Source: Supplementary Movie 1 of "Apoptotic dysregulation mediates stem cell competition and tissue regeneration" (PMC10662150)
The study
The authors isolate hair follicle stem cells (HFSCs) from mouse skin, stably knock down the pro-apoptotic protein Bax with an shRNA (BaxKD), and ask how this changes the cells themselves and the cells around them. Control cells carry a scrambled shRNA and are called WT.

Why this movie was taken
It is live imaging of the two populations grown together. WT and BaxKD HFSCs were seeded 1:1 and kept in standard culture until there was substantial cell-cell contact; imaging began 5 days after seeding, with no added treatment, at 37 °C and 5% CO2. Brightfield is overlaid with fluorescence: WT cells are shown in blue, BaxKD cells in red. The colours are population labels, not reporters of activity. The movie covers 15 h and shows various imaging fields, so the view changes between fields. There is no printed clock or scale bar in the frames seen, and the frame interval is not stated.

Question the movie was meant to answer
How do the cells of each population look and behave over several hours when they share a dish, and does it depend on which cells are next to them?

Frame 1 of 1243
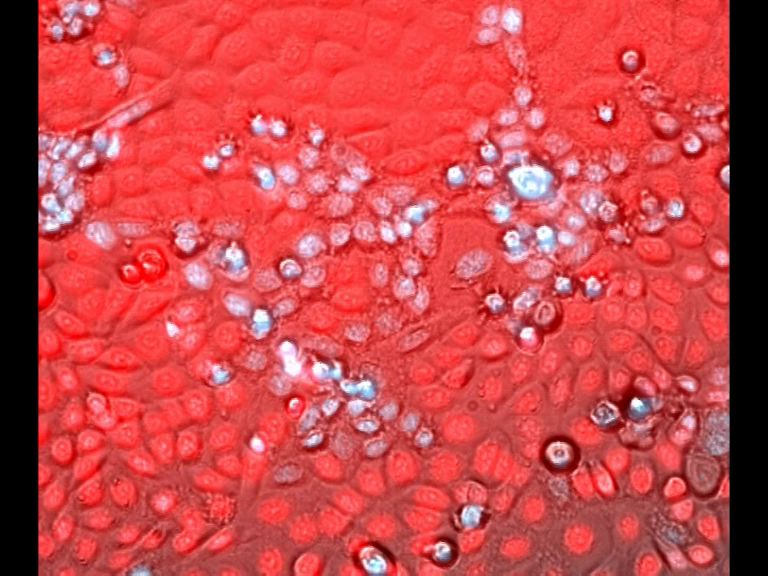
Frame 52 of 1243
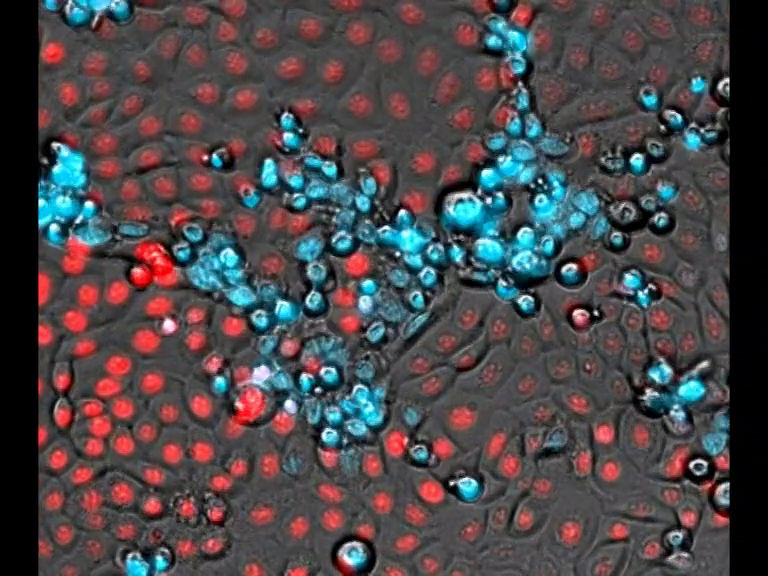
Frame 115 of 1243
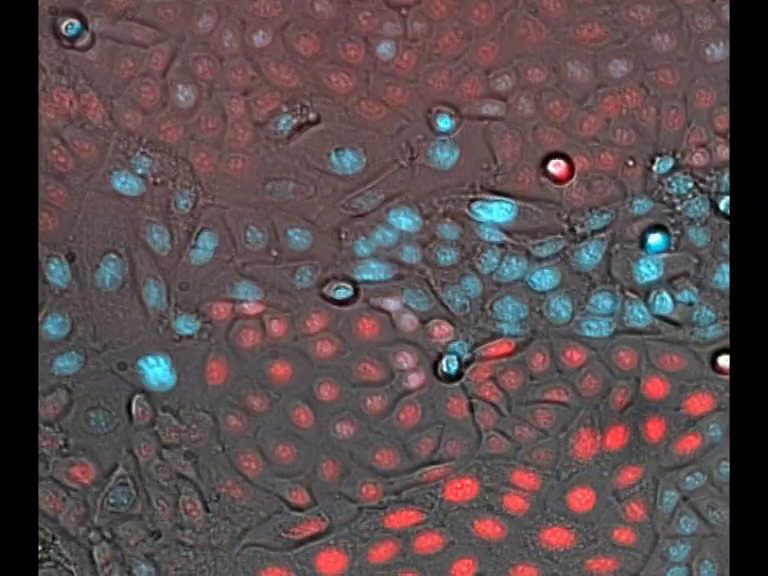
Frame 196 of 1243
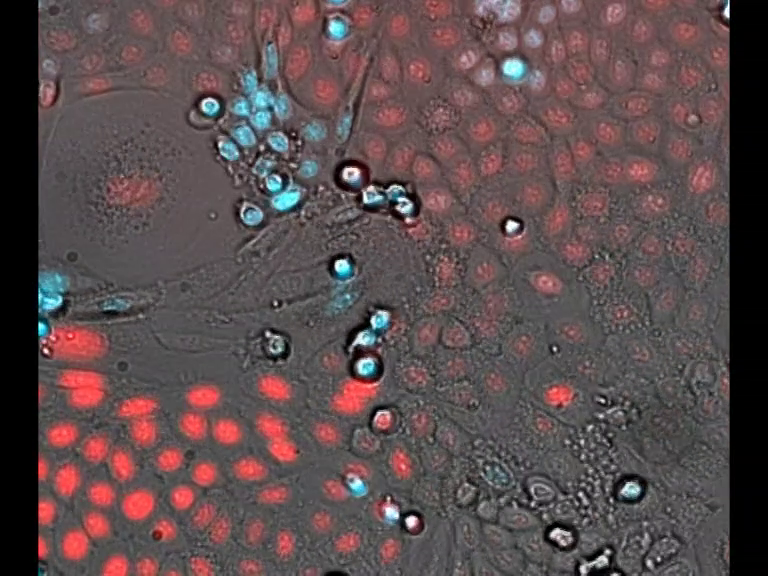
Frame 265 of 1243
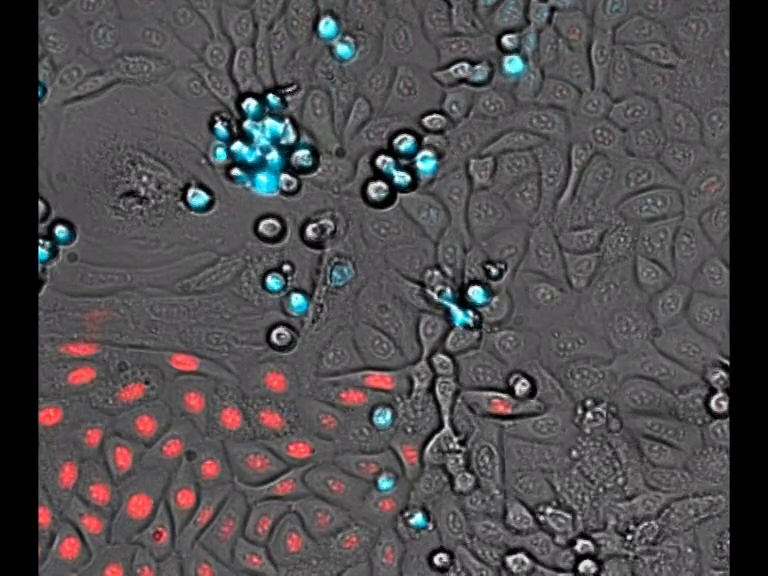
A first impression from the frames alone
WT cells collapse within hours while BaxKD neighbours in the same dish mostly stay spread. Seen: WT cells that begin flat contract, round, heap or fragment in field after field (268-355, 535-622, 625-712, 1069-1156), while most clearly labelled BaxKD cells stay attached. Known: Bax helps permeabilise mitochondria, so a higher death threshold in BaxKD cells is expected. That predicts BaxKD survival but does not by itself explain why unstressed WT cells should fail so widely. Inference: BaxKD cells may export a death or stress signal (loser elimination by apoptosis-resistant neighbours), or a shared stress may expose different thresholds.

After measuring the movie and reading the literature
Normal stem cells collapse beside death-resistant neighbours
In mixed cultures about half of the normal hair-follicle stem cells still visible after 15 hours have rounded up or broken apart while most labelled cells lacking Bax stay flat, which is the main result the paper itself reports and explains.

The observation is real. Movie 1 strings together 14 fields of mixed culture. Scoring each labelled object by the dark halo a rounded cell throws in brightfield, rounded WT cells go from 139 of 1189 to 475 of 846, and rounded BaxKD cells from 74 of 1192 to 82 of 664. WT rounding rises in 13 of 14 fields, at every scoring threshold tried. Field 802-891 does not rise.

The contrast has limits. BaxKD rounding also climbs in a few fields, most in field 1, and dark area rises in red territory in all 14, though less than in WT territory. The red display fades, so red cells vanish from the mask; in the field viewed closely they still lie flat, but BaxKD survival overall was not measured. Grey, unassignable cells contract too.

This is the paper's central result. The text cites this movie for loss of nearly 60% of WT cells in 15 h and Fig. 2f-h plots it. The first reader's question, why unstressed WT cells fail, is answered there: BaxKD cells display membrane TNF-alpha; caspase-8 is active almost only in WT cells, mostly those touching BaxKD cells; knocking down TNF-alpha or p65 in BaxKD, or TNFR1 in WT, stops the takeover; conditioned media do nothing; same-genotype mixes are stable. Movie 2, with TNF-alpha added, repeats the collapse in 6 of 6 fields, with half-rise at 5.9 h against 10.7 h.

Two of my measurements do not favour contact as the cause within this movie. Cells at the edge and inside of WT patches round equally, 277 of 501 against 105 of 187 (sum of). Nearness to red nuclei predicts rounding in only 4 of 13 fields at the end. Fading, movement and uncertain edges weaken both, so they do not refute the paper's caspase map and rescue experiments, but the movie alone cannot establish cause.

The speed is also open. The odds change of Fig. 2h in 15 h is about what Fig. 2b shows over four days (inference from plots). Imaging stress could add to TNF, or the filmed fields could simply be contact-rich. Onsets spread over hours, which argues against one shared hit. Fig. 1m films sparse WT cells that look intact over 4.5 h; I found no dense WT-only film, so this cannot be settled here.

The nearest other opened paper reports contact-dependent killing by apoptosis-resistant p53-null cells. The finding is sound, already reported by its source, and scored low.

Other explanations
1. Shared imaging or transfer stress exposing different thresholds: about 20% as main cause, about 40% as contributor.
FOR: WT cells were flat after 5 days together, then fail within 15 h of filming in 13 of 14 fields; edge and interior fail alike. Survival of about 40% WT against 110% BaxKD (Fig. 2h) is an odds change of 0.36 in 15 h; Fig. 2b's WT fold change 0.47 to 0.20 (read off plot) gives about the same over 96 h.
AGAINST: quarter-rise times spread from 3.8 to 10.4 h in the 13 responding fields, so no single synchronous hit; Fig. 2h counts chosen contact zones; sparse WT cells alone are filmed in Fig. 1m and look intact over the 4.5 h shown, though too sparse and short to settle it; TNF/TNFR1 rescue was by FACS, without filming.

2. Higher BaxKD threshold only, no induced killing: about 7%.
FOR: BaxKD cells survive ABT-199 and, modestly, TNF plus cycloheximide (about 40% against 23% at 6 h, read off plot).
AGAINST: TNF/TNFR1 rescue in either partner; Bcl2 overexpression gave only 1.1-fold enrichment.

3. Freely diffusing factor: about 5%. FOR: interior WT cells die too. AGAINST: conditioned and mixed-culture media did nothing.

4. Display artefact: under 3%. Red fading distorts red counts, but WT rounding and blebbing is in brightfield.

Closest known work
PMC10662150 (source, opened): same movie, same observation, same explanation. Nothing of the first reader's finding is left as new; only the edge/interior and rate comparison here is not in what I read.
PMC10820806 (opened), the nearest other paper: p53-null mouse ES cells, themselves apoptosis-resistant, raise caspase-8 and death in wild-type neighbours, need contact or short range; conditioned medium and fence tests are negative. Differs in cell type, mutation and time scale (days); it includes separate-culture controls.
PMC4511643 (search abstract only): contact- and caspase-dependent competition in cell lines.
PMC8718804 (search abstract only): blue light used for imaging alters cell behaviour; relevant to the stress rival.

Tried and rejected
- Red-cell counts as BaxKD survival: rejected, label fading.
- Distance to red nuclei and edge against interior as tests of contact: no consistent contact effect; reported as against the contact reading, but too weak to refute the paper.
- A common onset of failure across fields: rejected, quarter-rise times spread 3.8-10.4 h.
- My first half-rise median of 9.4 h included non-responding field 802-891; replaced by 10.7 h for 13 fields.
- My first statement that no WT-only film exists: corrected, Fig. 1m films sparse WT cells.
- First analysis run printed nothing; a check stopped part-way; full results in a check.
- Literature searches found no independent BaxKD competition report.

